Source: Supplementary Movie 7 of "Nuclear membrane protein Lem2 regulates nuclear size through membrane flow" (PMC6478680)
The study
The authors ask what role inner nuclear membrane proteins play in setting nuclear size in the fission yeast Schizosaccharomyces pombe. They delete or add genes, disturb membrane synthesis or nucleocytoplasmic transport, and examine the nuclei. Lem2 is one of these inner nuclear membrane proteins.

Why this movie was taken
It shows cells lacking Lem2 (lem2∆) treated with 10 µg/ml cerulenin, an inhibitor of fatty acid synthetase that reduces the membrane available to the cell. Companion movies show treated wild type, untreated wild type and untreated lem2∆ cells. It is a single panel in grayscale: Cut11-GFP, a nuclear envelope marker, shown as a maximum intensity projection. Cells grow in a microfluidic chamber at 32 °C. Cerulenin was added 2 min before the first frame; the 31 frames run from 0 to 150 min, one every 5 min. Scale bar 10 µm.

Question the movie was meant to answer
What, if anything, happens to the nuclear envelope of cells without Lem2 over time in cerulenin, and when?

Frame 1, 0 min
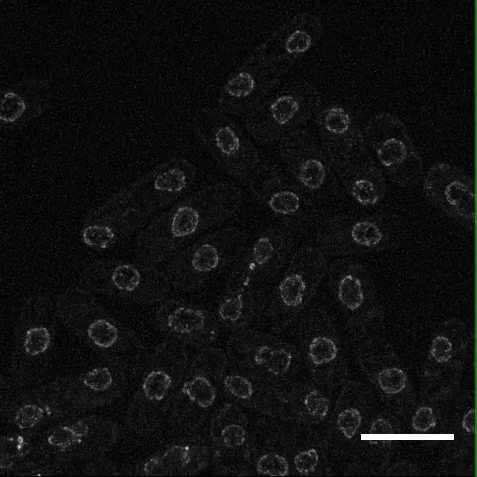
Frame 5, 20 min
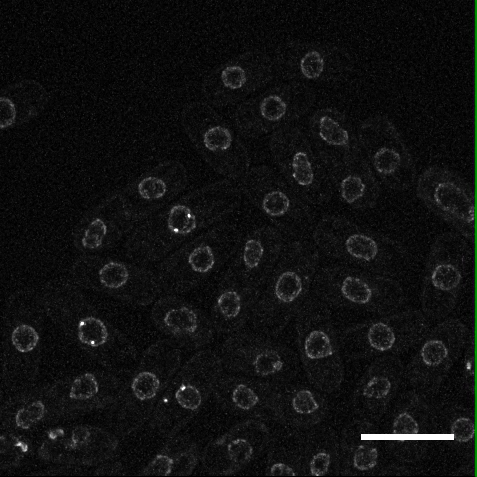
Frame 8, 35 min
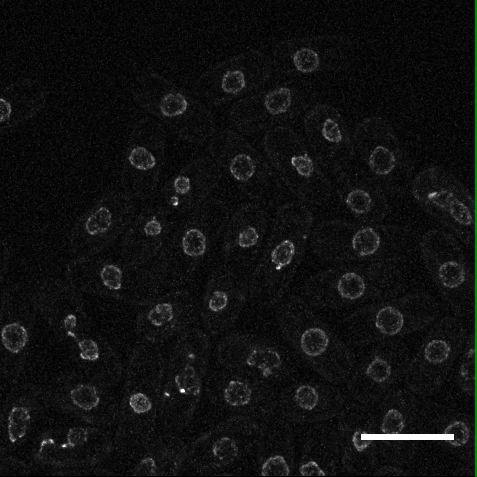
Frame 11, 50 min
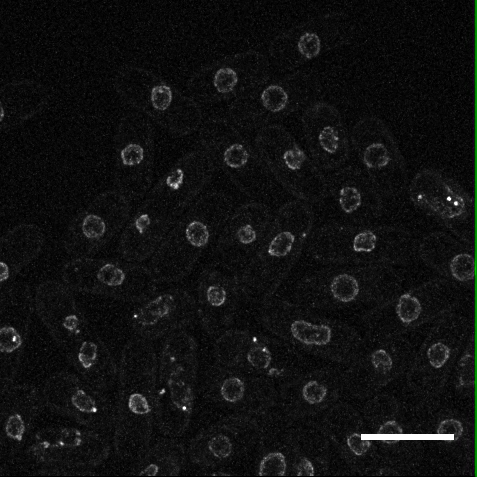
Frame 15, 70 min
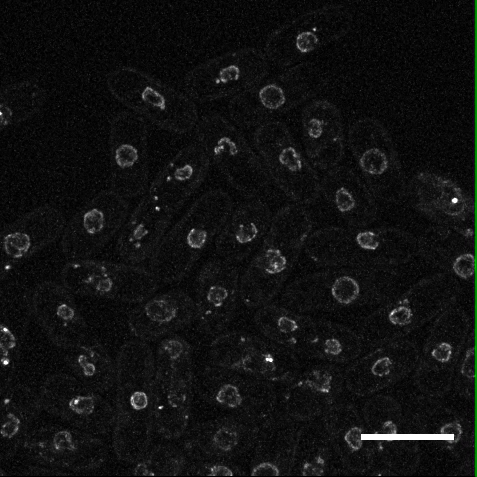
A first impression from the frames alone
Nuclei become rounder and smoother before they collapse. At 0-10 min many interphase nuclei are oval, cornered or lobed. By about 30-45 min several of the same neighbourhood have nearly circular, smooth rims, and collapse follows. My earlier notes said only that corners came and went. A possible reading is that untreated lem2∆ nuclei carry slack envelope, that lipid shortage uses or drains the slack first, and that a taut sphere is the state that later fails. Roundness could then be a warning sign and not health. Recovery from loading into the chamber is an alternative.

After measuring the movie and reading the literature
Nuclei round up early, drug or not
Most nuclei become rounder in the first 15 to 20 minutes of this movie, but so do most nuclei in the drug-free movies of the same mutant, so the rounding is probably settling at the start of imaging and is not shown to warn of collapse.

The decisive test the first reader named, rounding in untreated cells, came out against its reading: untreated lem2∆ nuclei become rounder over the same minutes.

The first reader saw nuclei lacking Lem2 turn from oval or cornered to nearly circular before collapsing in cerulenin, and suggested that lipid shortage takes up slack envelope, leaving a taut sphere that later fails.

The rounding is real. In the main movie the median aspect ratio was 1.31-1.37 in the first 10 min, 1.18 at 20 min and 1.165 at 40 min; the share of round nuclei rose from under a tenth to 0.44. Followed one by one, 21 of 26 nuclei were rounder at 15-30 min than at 0-5 min. It is not universal: 7 of 26 nuclei that collapsed were never scored round. Roundness is lost again as nuclei shrink. The early elongation has no common direction, so drift is unlikely.

Without drug, 40 of 56 lem2∆ nuclei rounded in the same window, against 44 of 53 with drug; the size of the change did not differ (p=0.26). Untreated nuclei then showed no further trend (35 of 69), so the measure does not fall by itself. Treated wild type did the same (33 of 40); untreated wild type, already nearly round, gave 8 of 10, not significant. The weakest control is Movie 8, clear only in the earliest window (17 of 24, p=0.0065) and not in later ones (p=0.13-0.32).

Roundness is no warning. In the main movie collapse followed within 15 min after 14 of 69 round intact frames and 47 of 104 non-round ones, and rounder nuclei collapsed later; Movie 3 showed no significant relation. Non-round nuclei may already be failing, so roundness is not shown to protect either.

The best explanation is settling after setup. Cells had been pushed at 8 psi into a 3.5 µm chamber and washed, and drug or ethanol went in 1-2 min before recording. That cause is inferred; flow, squeezing, medium and temperature cannot be told apart. Fission yeast nuclei change shape quickly with osmotic conditions, which makes quick recovery plausible.

One result leans the other way: treated lem2∆ nuclei rounded slightly more between 15-25 and 30-45 min (39 of 67, p=0.031; p=0.05 against untreated). It is weak and uncorrected, and leaves about a 10% chance of a small drug effect.

The paper plots volume, not roundness, and mentions no settling period in what was read. The lesson is practical: the first 15 min should not serve as a shape baseline.

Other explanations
1. Cerulenin drains slack envelope to a taut sphere that then fails. For: small continued rounding of treated lem2∆ after 15-25 min (p=0.031; treated vs untreated p=0.05, uncorrected, one of many tests); late rim smoother in M3 than M4 among intact nuclei (e36 0.025 vs 0.030, p=0.027); larger e36 fall in M7 than M8 (p=0.0023), but M7 began from a worse shape and M3 vs M4 shows none (p=0.97). Against: same early rounding without drug; intact nuclei keep or gain area (ratio 1.03). As main cause 2%; as a small addition 10%. Tension was not measured and cannot be at 5 min sampling.
2. Roundness warns of collapse. M7: collapse within 15 min after 14 of 69 round intact frames vs 47 of 104 non-round (p=0.001, frames not independent, and non-round nuclei may already be failing); rounder nuclei at 15-30 min collapsed later (rho -0.44, p=0.023, n=26). M3: 47 of 361 vs 16 of 79 (p=0.11), rho -0.02, n=32. Opposite or no relation. 2%.
3. Selection, misshapen nuclei leaving the pool. Same tracks change, so at most partial. 5%.
4. Imaging artefact (drift, focus, smear). Random orientation and recurrence at another magnification argue against it; a focus shift was not tested directly. 4%.

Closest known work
Nearest: PMC9410708 (opened, passages): S. pombe nuclei become involuted in hyperosmotic shift and, in protoplasts, spherical within 1 min in hypoosmotic shift, with resting envelope tension near zero. Same: quick reversible change of nuclear shape with cell conditions. Differs: controlled osmotic shift, no lem2∆ or chamber loading in the passages read.
PMC6478680 (source, opened): lem2∆ shape defect and collapse; Supp. Fig. 6b, one drug-free nucleus rounding as it shrinks.
PMC7264229 (opened, passages): abnormal envelope rare (0.3-3.9%) in WT, lem2∆, lnp1∆; >85% in the double mutant.
PMC4813296 (opened, passages): Cutin-1 on fatty acid synthase reduces nuclear size within 1 h; no interphase rounding seen.
PMC6829894 (opened, passages): review of nuclear mechanics; no loading transient found.
PMC1993828 (abstract only): vesicle-like nuclear mechanics.
Left as new: only the practical note that shapes in the first 15 min are not a settled baseline.

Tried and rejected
Drift or smear by long-axis orientation (random in M7 and M8). Survivor selection by paired and intact-only tracks. Three early/late windows plus a later window as a null; the early fall holds in pooled untreated lem2∆ in all three (42/61, 42/59, 40/56). Roundness as predictor of collapse; 'ever round' vs 'never round' (60 vs 30 min) set aside because long-lived nuclei have more chances to be round. Tension from shape fluctuation: frame-to-frame aspect change falls in every movie but 5 min sampling is too slow. Not possible: Movies 1 and 2 (limit of five), cells settled before drug, separating flow, temperature and ethanol. Searches for loading-induced nuclear shape change found nothing direct.

